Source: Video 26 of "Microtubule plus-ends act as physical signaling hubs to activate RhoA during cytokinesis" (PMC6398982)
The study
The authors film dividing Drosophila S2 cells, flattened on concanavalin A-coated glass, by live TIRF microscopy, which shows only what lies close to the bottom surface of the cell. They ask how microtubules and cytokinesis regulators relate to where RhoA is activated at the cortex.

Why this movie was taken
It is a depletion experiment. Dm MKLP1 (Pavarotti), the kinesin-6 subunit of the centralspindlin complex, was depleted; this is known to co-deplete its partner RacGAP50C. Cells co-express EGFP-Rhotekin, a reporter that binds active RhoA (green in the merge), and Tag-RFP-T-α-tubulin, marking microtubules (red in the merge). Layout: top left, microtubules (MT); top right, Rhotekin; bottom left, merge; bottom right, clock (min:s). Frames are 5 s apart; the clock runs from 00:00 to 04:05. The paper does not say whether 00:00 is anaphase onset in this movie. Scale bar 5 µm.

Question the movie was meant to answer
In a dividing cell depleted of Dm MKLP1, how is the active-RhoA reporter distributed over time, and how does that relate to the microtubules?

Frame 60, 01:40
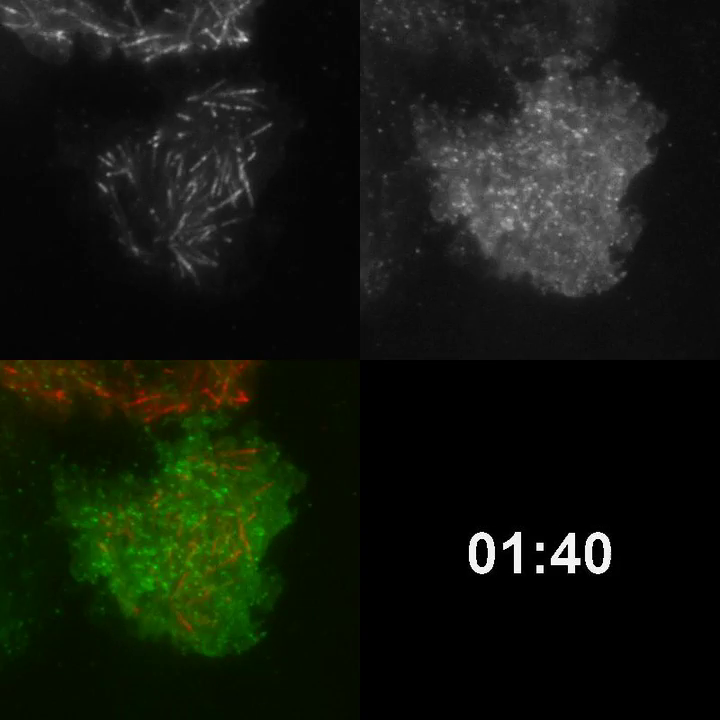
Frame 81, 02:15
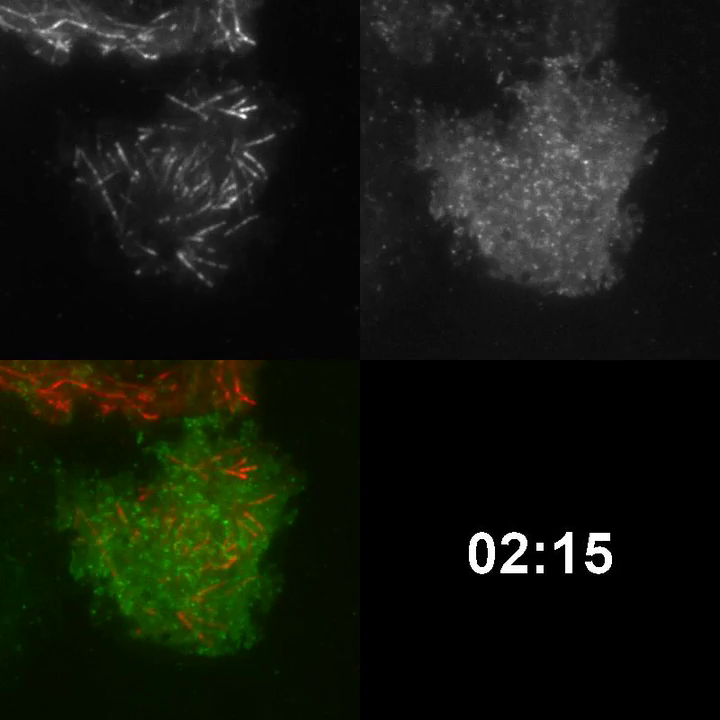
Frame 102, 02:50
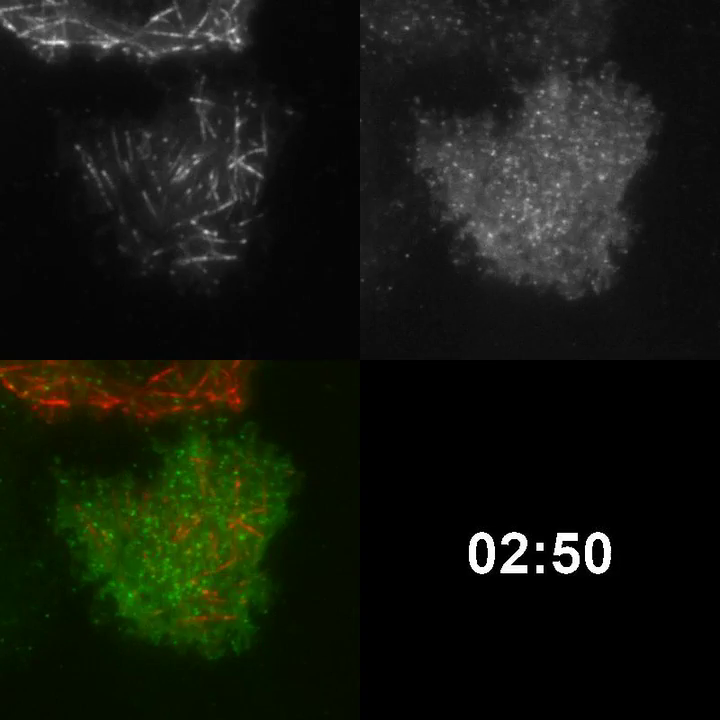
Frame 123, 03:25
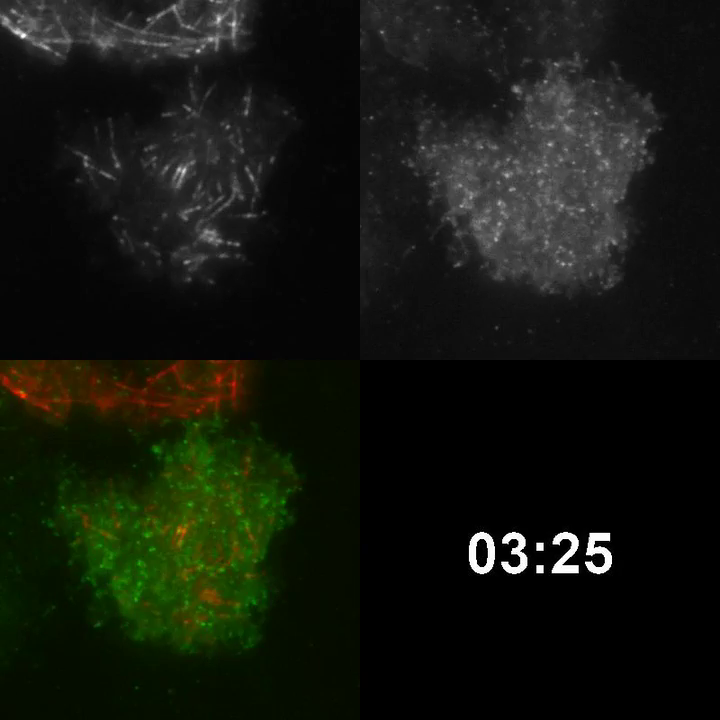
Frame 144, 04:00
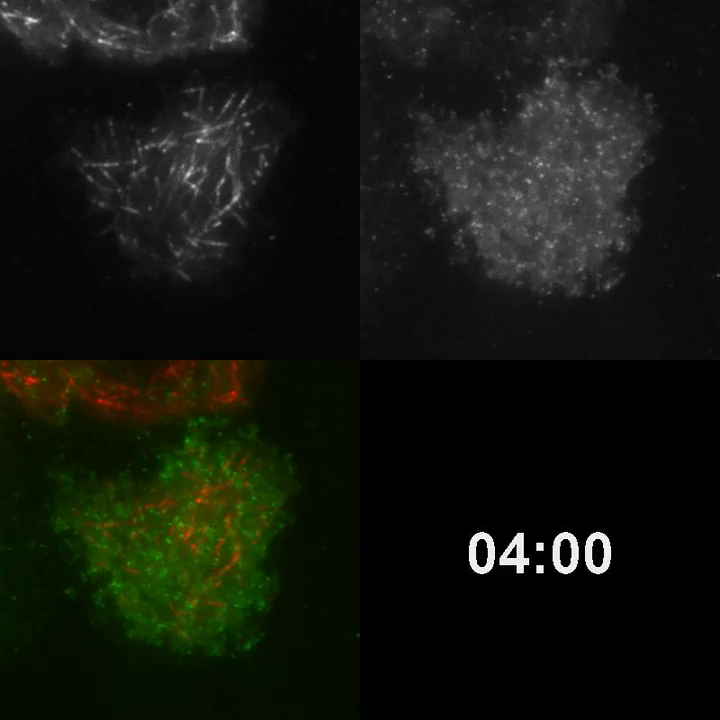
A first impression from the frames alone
Microtubule ends briefly line up in a row across mid-cell despite centralspindlin depletion. Seen: around 02:25-02:30 the comb of short fibres in the side lobe and the tight parallel group in mid-cell form one nearly continuous arc of side-by-side ends, with fewer fibres just beyond it toward the neighbour's half. The notes treat comb and group as separate. Inference: fibres from the far aster may be stopping at a shared limit near the equator, through antiparallel overlap or a chromatin-derived cue that does not need Pavarotti. Rhotekin shows no matching row, so the cell might arrange microtubules at the equator yet fail to convert this into RhoA activation. Chance alignment or a tilt of the array through the TIRF layer could look the same.

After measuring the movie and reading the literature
Mid-cell microtubule group seen in one Pavarotti-depleted cell
In the one fly cell filmed after depletion of the kinesin-6 Pavarotti, microtubules near the glass thin out on both sides of a short parallel group at mid-cell, with no active RhoA band on it; the wider cell-crossing row first reported is no tighter than chance, and what makes the group is untested.

The tests that would settle the cause cannot be run here: no EB1, chromatin or Feo label, no depth data, and one depleted cell. What follows concerns that one cell.

Pavarotti depletion removes centralspindlin, a bundler and RhoA-signalling platform of the anaphase midzone. The first reader saw fibre ends briefly forming a row across the cell and asked whether the equator is organised although RhoA ignores it.

The wide row is not supported. The reported window is six unique images. Ends in the comb, mid group and opposite flank scatter about a common arc as much as in composites of unrelated times (p 0.21-0.93). The test finds planted rows up to about 9 px jitter, so a loose arc, visible by eye, is not excluded. Comb ends lie within 40 px of the cell edge in 20 of 21 measurements. Mid-group ends mostly stop 63-104 px short of it, yet at neighbouring angles fibres continue past.

The mid group itself is real: short parallel fibres between the two sites from which fibres fan. Signal at its sides falls from 0.98 and 1.17 of the middle to 0.31 and 0.31. It is not brief, holding its place from 100 s to the end; only the far-side gap is brief, refilling to 0.83. The middle brightens modestly (4.87 to 7.11), so the change is mostly loss at the sides, as a lifting spindle could also give. I placed the strip after seeing the group.

Video 24, where GFP-RacGAP50C marks the midzone, narrows by nearly the same ratios, to 0.29 and 0.32, although its middle doubles. Of five other movies, three show a like group and two do not; Video 7, with centralspindlin, lacks a lasting one. In the depleted cell the group is no steadier than other regions (0.40, against 0.68 in Video 24's midzone). I infer residual midzone or equatorial astral fibres, at about 55%, with TIRF geometry the main rival.

Rhotekin is flat across the group (1.02, against up to 1.64 in Video 7). That agrees with the paper's 11 of 13 depleted cells without localized RhoA; Figure 5-figure supplement 2B shows this cell at two other times.

An equatorial landmark without Pavarotti is known: Polo::GFP reaches the midzone in 10/10 pav-RNAi S2 cells through Feo and Klp3A, without furrowing. What remains new is a single near-cortex microtubule view beside a RhoA reporter. Blocked ends, overlap and a chromatin cue are untested.

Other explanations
1) TIRF geometry (about 25%): flanks lift off the glass so only the middle is lit. For: the change is mainly loss at the sides; haze around the group. Against: fibres near both sites stay bright. No depth data; it may coexist with the best explanation and apply to Video 24.
2) Chance arrangement of dynamic astral fibres (about 13% for the mid group; the likely account of the wider row). For: ends no better aligned than composites; ordinary turnover. Against, for the group: fixed position from 100 s and narrowing on both sides, though that had no random-placement null.
3) Residual centralspindlin from incomplete RNAi as sole cause (about 5%). For: localized RhoA was absent in 11/13, not all, depleted cells. Against: no Rhotekin band in this cell, which is only indirect.
4) Display, bleaching or repeated frames (<2%): repeats and about 10% signal loss cannot make a spatial band.
5) Far-aster fibres stopping at a shared limit: untested; kymographs too crowded at 5 s, and the end measurements do not support a shared limit.

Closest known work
Nearest, opened: PMC1894651, D'Avino et al. 2007. Same: pav RNAi in S2 cells, no furrow, Polo::GFP still at the midzone in 10/10 cells; Feo and Klp3A needed. Differs: Polo, not tubulin at the cortex, and no RhoA reporter. Left as new: one TIRF view of the microtubules with a RhoA reporter in the same cell.
Opened: PMC3080273, EB1 ends tightly at the equator in only 25% of unperturbed S2 anaphase cells; no depletion.
Opened: PMC6398982, the source.
Not opened, abstracts only, leads: PMC6616649 (PRC1/KIF4A make midzone bundles in vitro), PMC4029619 (furrow myosin needs Orbit, not centralspindlin), PMC4557309 and PMC4838857 (centralspindlin bundles MTs or reinforces the central spindle).

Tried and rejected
A tight aligned row: rejected, with planted rows detected. Unusual stability of the mid group: rejected. Rhotekin row: rejected, Video 7 as positive control. The first Video 7 control used a wrong panel offset and was discarded. The first convergence fit returned nothing; redone in a check. Radial kymographs could not say whether ends stop at the group. Video 7 MT profile did not reproduce lasting narrowing.

